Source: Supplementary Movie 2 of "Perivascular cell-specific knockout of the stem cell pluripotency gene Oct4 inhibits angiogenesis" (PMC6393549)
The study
The authors delete Oct4 in adult mice, using tamoxifen and Myh11-CreERT2, in smooth muscle cells and a subset of pericytes, the cells that wrap blood vessels. They then injure the mice and examine the vessels. One injury is an alkali burn to the centre of the cornea.

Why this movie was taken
It shows the live cornea of an anaesthetised Oct4 knockout male 3 days after the burn; a separate movie shows a control with normal Oct4. Green is eYFP, permanently marking the Myh11-lineage perivascular cells. Red is 70 kDa rhodamine-dextran, injected behind the opposite eye less than about 3 to 5 min before recording. It is a single field of vessels at the corneal edge (limbus). Each frame is a maximum projection of a confocal z-stack (25-30 slices, 3 µm apart), repeated for 90 min. There are 50 frames; the exact interval is not stated, and the frames shown have no clock, scale bar or labels.

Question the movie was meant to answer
How is the injected dextran distributed inside and outside the vessels, and does this change during the recording?

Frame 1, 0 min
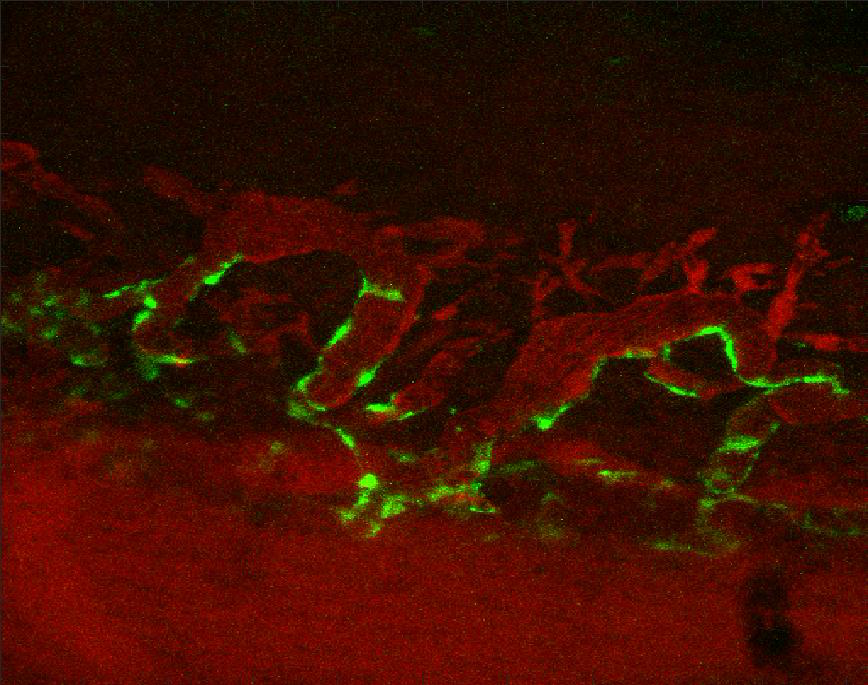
The limbal vessels form the border between perfused conjunctiva and the cornea, which normally stays avascular and transparent. Endothelial cells line each tube and their junctions hold back most plasma macromolecules; mural cells (smooth muscle cells and pericytes) wrap the outside, regulating calibre and helping to stabilise that barrier. Dextran of 70 kDa, close to albumin in size, should therefore stay largely in the plasma for a while, and its spread into tissue reports leak. The experiment asks how well vessels retain it when Myh11-lineage cells have lost Oct4, three days after a burn that provokes inflammation and vessel growth.

The network is perfused: dextran fills wide, probably dilated loops and thin, branched, blunt-ended processes that look like sprouts, pointing toward the dark side, probably the cornea. eYFP+ mural cells lie along the larger vessels as elongated bodies with gaps between them, while most of the thin processes carry little or no eYFP, although unlabelled pericytes could be present.

Dextran signal is already diffuse across the tissue on the opposite side, presumably conjunctival, and there it rivals the lumens. This could be early leakage, but with no pre-injection frame, out-of-focus deeper vessels or autofluorescence could contribute. Whether it rises while the lumens fade will be more telling.

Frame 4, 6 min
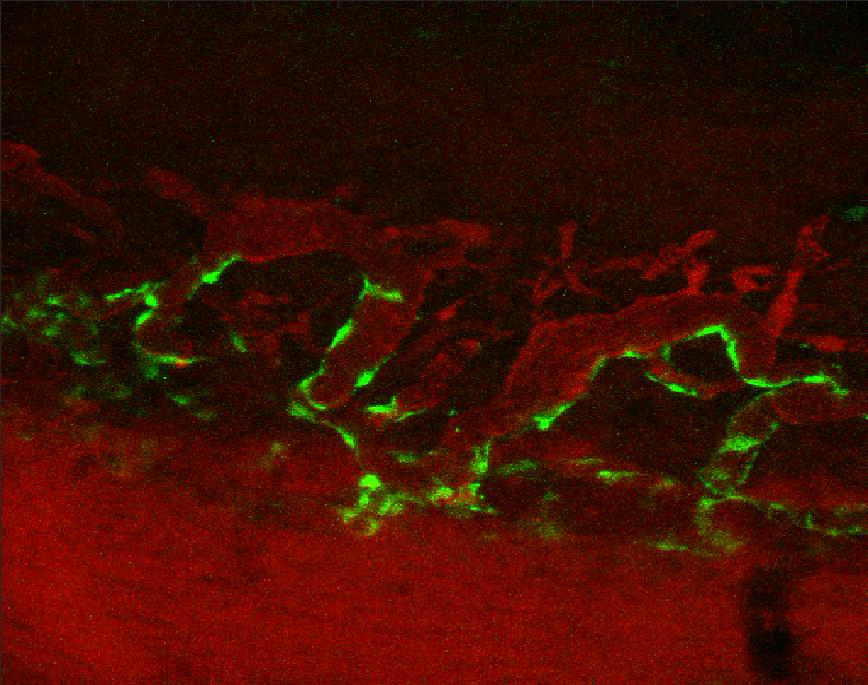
Dextran is probably building up outside the vessels as plasma dextran falls. Over these six minutes the diffuse signal on the presumed conjunctival side climbs smoothly by about 17%, while the wide lumens stay filled but dim by roughly 7 to 20%. That opposite change fits plasma dextran crossing leaky endothelium and spreading through loose stroma, as happens in other inflamed tissues when junctions loosen; loss of tracer elsewhere in the body could add to the fall.

The rise is not uniform. A patch beside the clustered eYFP+ cells dims together with the lumens, so it may be a deeper, blurred vessel rather than leaked dextran, and one small loop near the cornea loses its clear outline. A slight focal shift could do both, so the leak reading stays provisional.

No dextran halo grows around the sprout-like tips or the gaps between eYFP+ cells, so no leak site can be assigned. The eYFP+ mural cells hold their positions and shapes, and vessel calibre looks unchanged, so neither mural-cell detachment nor visible constriction accompanies the early change.

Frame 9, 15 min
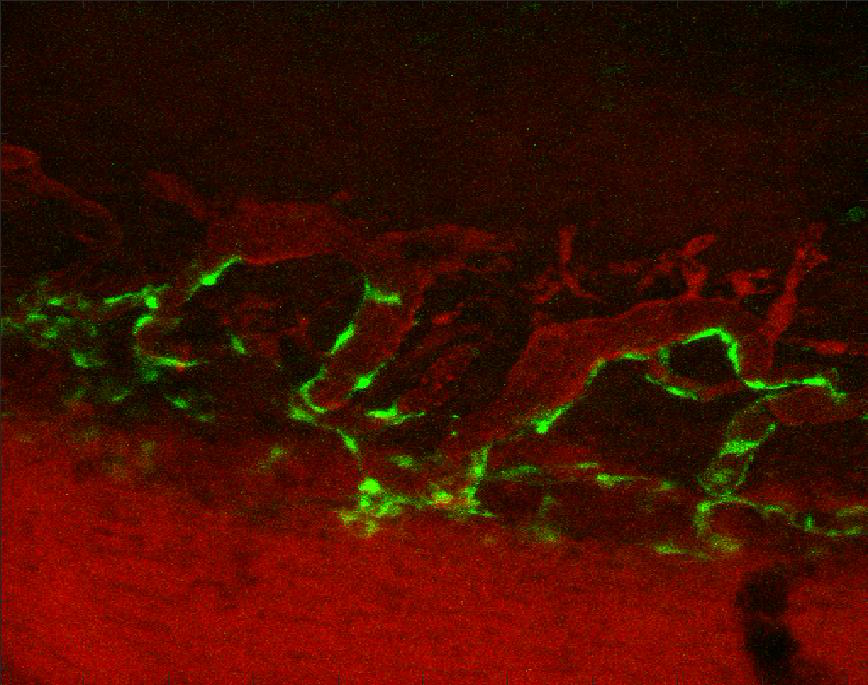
Dextran is leaving the plasma and collecting in tissue, and the evidence is now stronger. From 6 to 15 min the diffuse signal on the presumed conjunctival side rises steadily by a further 17%, while the wide lumens and several sprout-like processes dim slightly. Drift in laser power or gain would move both the same way, and the eYFP+ cells stay sharp, so a large focal shift is unlikely. Lumens could also fade because dextran is lost elsewhere in the body.

The location qualifies this reading. The stroma enclosed by the loops stays dark, and the corneal side gains only a faint, even haze that scattered light could explain, so the visible limbal vessels are not obviously the source. Dextran probably escapes mainly from conjunctival or deeper vessels that are not resolved here, or spreads more easily through that looser tissue.

eYFP+ mural cells stay in place and vessel calibre holds, so the redistribution needs no visible mural-cell rearrangement. Without the control, it cannot be attributed to Oct4 loss.

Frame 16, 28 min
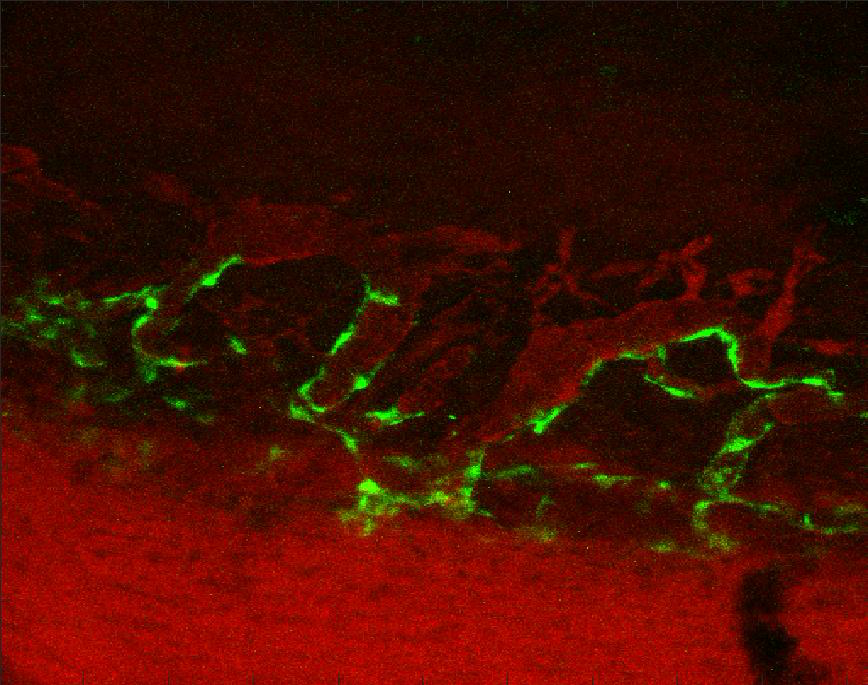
Dextran continues to shift from plasma to tissue, and the pace is already slowing. The diffuse conjunctival-side signal gains about 10% in these 13 minutes, less than in either earlier interval per minute, while the wide lumens and most thin processes fade by a few to about 10%. Falling plasma concentration probably explains most of the fading, through leak here and loss elsewhere in the body, and lower plasma levels would also slow entry into tissue.

The cornea beyond the sprout-like tips at one flank darkens by about half, and the tip and blurred eYFP+ cell there fade with it. Tissue moving out of the imaged depth or a local shadow explains this better than a sprout losing perfusion.

The small dark spots within the diffuse signal keep the same contrast relative to their surroundings as the tissue brightens. They may be cells excluding dextran, as expected if it fills the spaces between them, but pigment could look similar.

The bright tissue's border stays near the outermost eYFP+ cells, and the stroma inside the loops remains dark, so dextran accumulates mainly where it already was, without a visible front moving into the cornea. eYFP+ cells and the main vessels keep their arrangement, so no visible mural-cell retraction accompanies the change.

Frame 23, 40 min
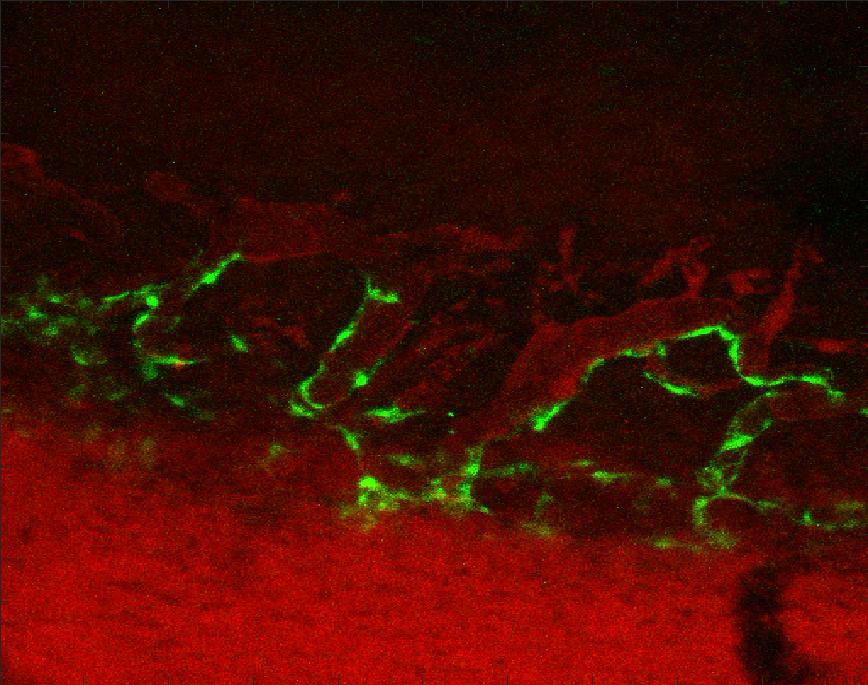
Dextran keeps redistributing slowly rather than reaching a clear new state. Over these 12 minutes the conjunctival-side tissue stays about twice as bright as the wide lumens and gains only about 4%. The bright zone's edge creeps toward the nearby eYFP+ cells on one flank of the field and barely moves elsewhere. That fits dextran spreading through loose stroma from where it had already collected, although slight tissue drift could also shift the edge.

Several thin, sprout-like processes and fine loops fade more than the wide lumens, which hardly change. A fall in plasma dextran alone should dim both in proportion, so the difference points to a small change in focus or tissue position. The darkened corneal flank widens beside the most affected tips, and nearby eYFP also weakens in places. Some fine loops now look broken up, but vessel closure cannot be inferred.

The wide vessels keep their calibre, the eYFP+ mural cells stay in place, and neither the stroma inside the main loops nor the cornea clearly fills. The visible limbal vessels therefore still show no obvious leak site.

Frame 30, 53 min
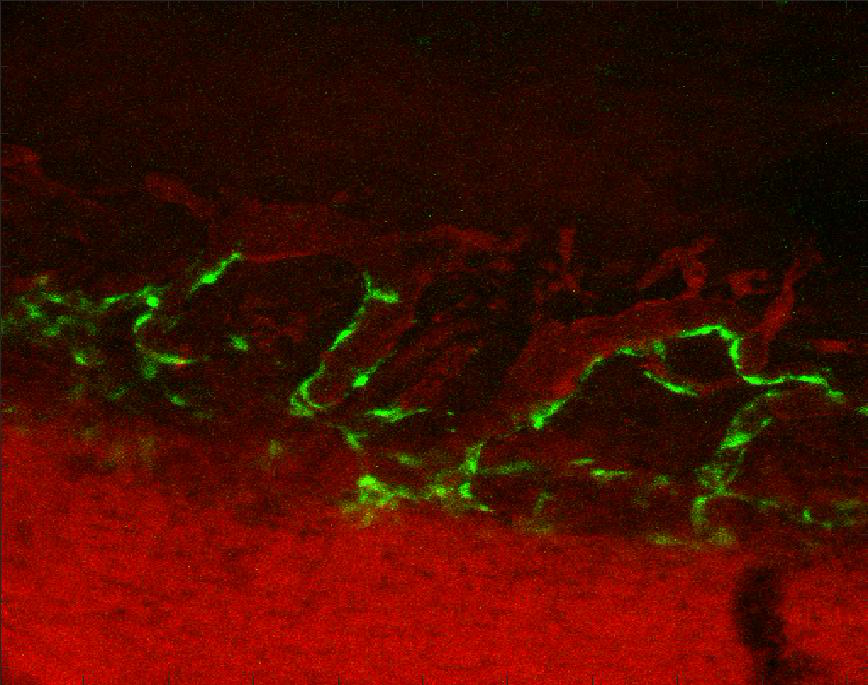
The tissue pool of dextran is nearing a steady level, while the plasma signal keeps slipping. Over these 13 minutes the conjunctival side brightens by only about 2 to 3%, and its edge makes no sustained advance toward the eYFP+ cells, so the creep suggested earlier did not continue. Entry probably slows because less dextran remains in plasma, while diffusion and lymphatic drainage carry some away. The tissue is still below the detector's ceiling, so the slowing is not simply a saturated display.

The wide lumens lose a further few per cent, and their walls stay traceable. The broadest lumen, lined by eYFP+ cells, looks clearly dimmer only at 53 min itself, which may be a momentary fluctuation. One process at the corneal edge now joins its parent loop more clearly, although other processes fade, which supports a focal change rather than vessel closure as the cause of the earlier breaks.

Mural cells hold their positions, and no dextran halo forms around the sprout-like tips. The resolved limbal vessels still show no local leak.

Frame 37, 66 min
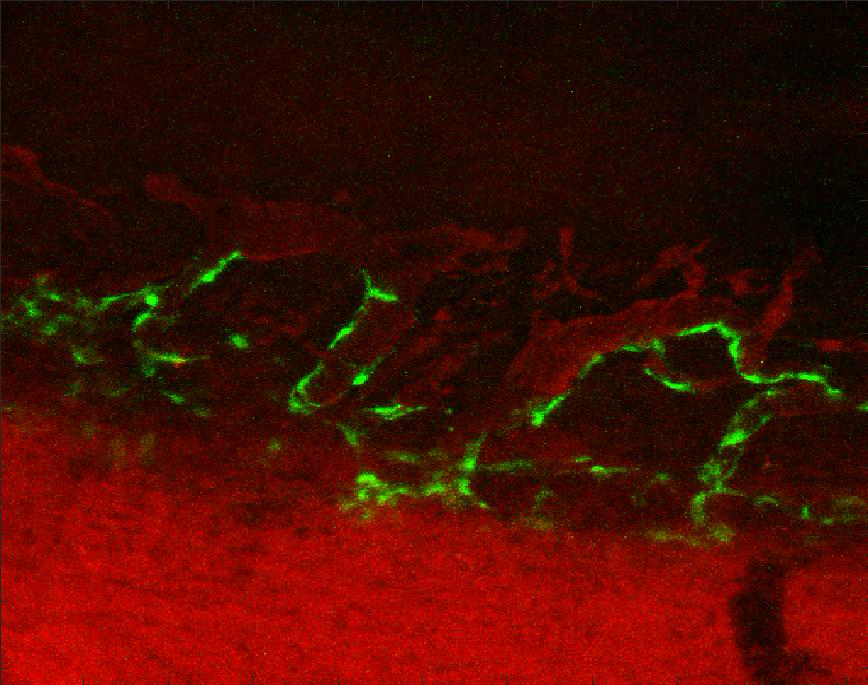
The dextran distribution reaches its crest: the conjunctival-side tissue gains its last 2% and stops rising at about 60 to 64 min, roughly 65% above its starting level. The broadest lumen holds steady, while the other wide lumens and the sprout-like processes remain filled and lose a little. Reduced entry from a falling plasma pool, with diffusion and lymphatic drainage removing some dextran, could produce this levelling.

One stretch of the border beneath the eYFP+ cells dips slightly around 59 to 64 min and partly recovers, while neighbouring stretches keep or gain signal. A brief focal shift explains that better than local clearance.

The tissue is now more than twice as bright as the lumens. Passive leak alone would not concentrate dextran above plasma, so brightness here is not concentration: red cells exclude dextran and absorb light inside the lumens, and earlier higher plasma levels, dextran retention or autofluorescence probably contribute.

eYFP+ mural cells keep their positions, calibre holds, and no halo forms around the sprout-like tips, so the visible limbal vessels still show no local leak.

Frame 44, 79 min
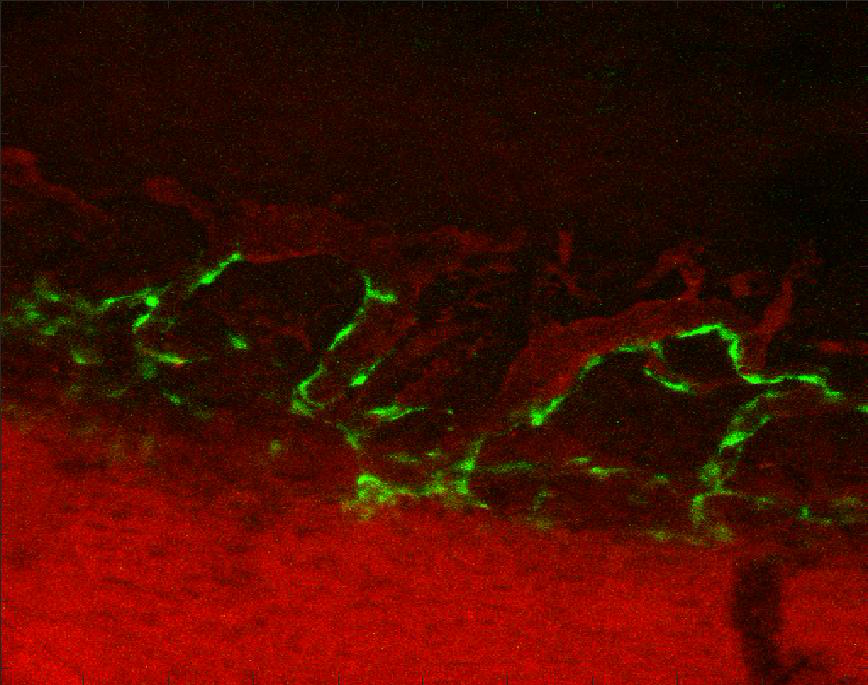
The dextran distribution stays near its plateau, with no new phase of leak. The deeper conjunctival-side tissue is down by only 1 to 2%, and most of its border beneath the eYFP+ cells holds or gains slightly, with a loss of a few per cent confined to one flank. Diffusion and lymphatic drainage could be starting to clear dextran as fast as it enters. The blurred eYFP patches near that border weaken too, however, which points at least partly to a small change in focus or tissue position, because clearance would not dim a cell's eYFP.

The wide lumens remain filled at nearly the same level, so plasma still carries dextran and now loses it slowly. Some fine loops and one branched, sprout-like process look fainter, which fits slowly falling plasma dextran as well as a focal change.

The sharply resolved eYFP+ cells along the main vessels stay in place, and the stroma inside the loops remains dark. Even late in the recording, then, these limbal vessels show no focal leak or visible loss of mural coverage.

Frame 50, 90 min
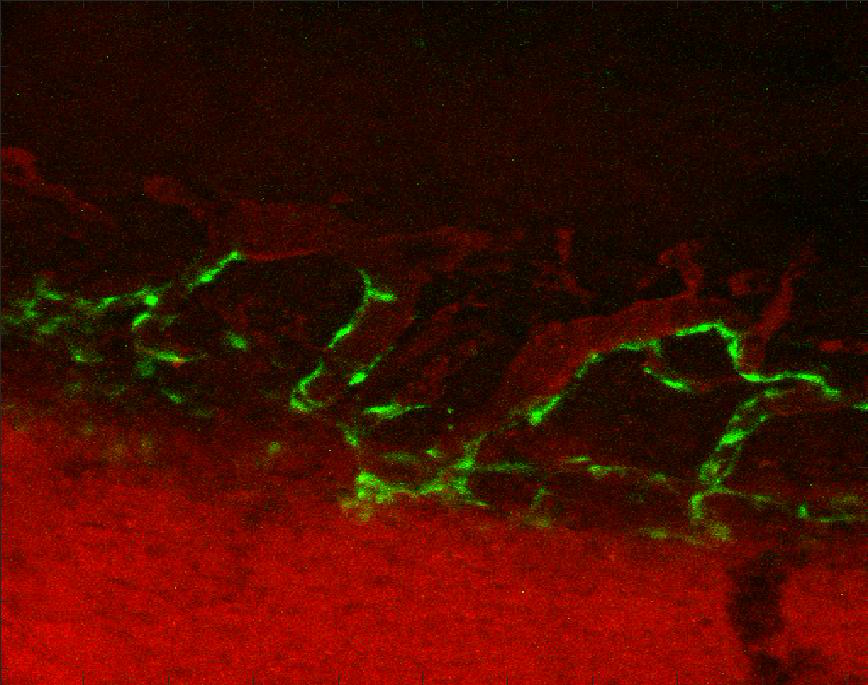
The system ends the recording with dextran in both compartments and no new burst of leak. The wide limbal lumens remain filled, so some tracer still circulates. The conjunctival-side tissue stays about two and a half times brighter than the broadest lumen but slips by about 3%, and its border makes no sustained advance. That fits drainage and diffusion now slightly outpacing entry from a depleted plasma pool, although bleaching or a small focal shift could cause so small a loss.

The fine loops between the large vessels look fainter again, yet eYFP+ cells along the deeper vessels look crisper and more continuous. That points to a small shift in focus or tissue position rather than vessel closure or new mural coverage. A dark, branch-like strip within the conjunctival-side tissue also becomes more broken; the same shift or dextran entry could explain it, and its identity is unclear.

Over 90 min, extravascular signal rose fastest in the first quarter hour, crested after about an hour and then eased slightly, without halos around the sprout-like tips or visible mural-cell detachment. Its source lies unresolved, and testing whether Oct4 loss contributes needs several control and knockout mice, not this field alone.

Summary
Endothelial junctions normally hold most 70 kDa dextran in the plasma, and mural cells outside the endothelium help stabilise that barrier. At 0 min, three days after the burn, dextran fills wide limbal loops and thin, sprout-like processes, and a diffuse signal already lies across the presumed conjunctival tissue. From 0 to 15 min that tissue signal rises by more than a third while the lumens dim. By 40 min the tissue is about twice as bright as the wide lumens. The rise is half complete by about 13 min, crests at about 60 to 64 min some 65% above its start, and then eases by about 5% by 90 min. A falling plasma pool, slower entry and drainage could explain this; the signal stays below saturation, so the levelling is not a display limit. The wide lumens stay perfused and nearly keep their calibre, and most sharply resolved eYFP+ mural cells stay in place. The stroma inside the loops and the cornea never clearly fill. One corneal flank darkens together with its sprout tips, probably as tissue leaves the imaged depth.

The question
Dextran occupies both compartments from the start, and the balance shifts from vessels toward conjunctival-side tissue. The 0, 15 and 40 min frames show the shift; the 66 and 90 min frames show the crest, the slight decline and the dimmer but still filled lumens. The opposite direction of the early changes supports extravasation over simple gain drift. The movie therefore answers the question partly. It shows the change in distribution, but not where dextran escapes: no halo forms around the resolved limbal vessels or sprout-like tips. Without a pre-injection frame, the starting tissue signal could include autofluorescence or deeper vessels. In the control movie dextran also appears outside vessels, with patches between the loops that glow and then clear, but tissue beyond the large vessels reaches only about half the brightness of a well-filled loop, whereas here tissue exceeds the broadest lumen throughout. That difference fits a leakier bed after Oct4 loss, but two fields that may differ in depth and gain cannot establish the cause.

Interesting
1. eYFP+ cells line mainly the conjunctival-facing wall of the broadest vessel, while its corneal-facing wall, where sprout-like processes arise, is nearly bare. Sparse mural coverage might permit sprouting there, or the vessel may simply be a venule: in sutured corneas with normal Oct4, venules have few mural cells and perfused sprouts lack pericytes (PMC6045577). The asymmetry is clear, its meaning uncertain, and unlabelled pericytes are possible. Staining for NG2, PDGFRβ and CD31, with the control, would test it.

2. Dextran-rich tissue ends near the outermost eYFP+ cells and barely advances in 90 min. Denser limbal matrix or lymphatic drainage could restrict its spread, or the tissue layers may simply lie at different depths. The control has large eYFP-lined vessels on this side; none is resolved here, so a source vessel may lie outside the imaged depth. I am moderately sure of the border and unsure of its cause. Single z-slices, LYVE1 staining and a dextran injection into the conjunctiva would help.

3. A dark, branched strip within the bright tissue persists, stays almost black until about 28 min and then brightens slowly, faster than its surroundings. It could be an unperfused vessel, nerve, lymphatic or shadow from overlying pigment; a fixed shadow alone would keep a constant ratio to the tissue, so dextran entry or a focal shift must also contribute. Its identity is a guess; CD31, LYVE1 and βIII-tubulin staining plus brightfield imaging could distinguish these.

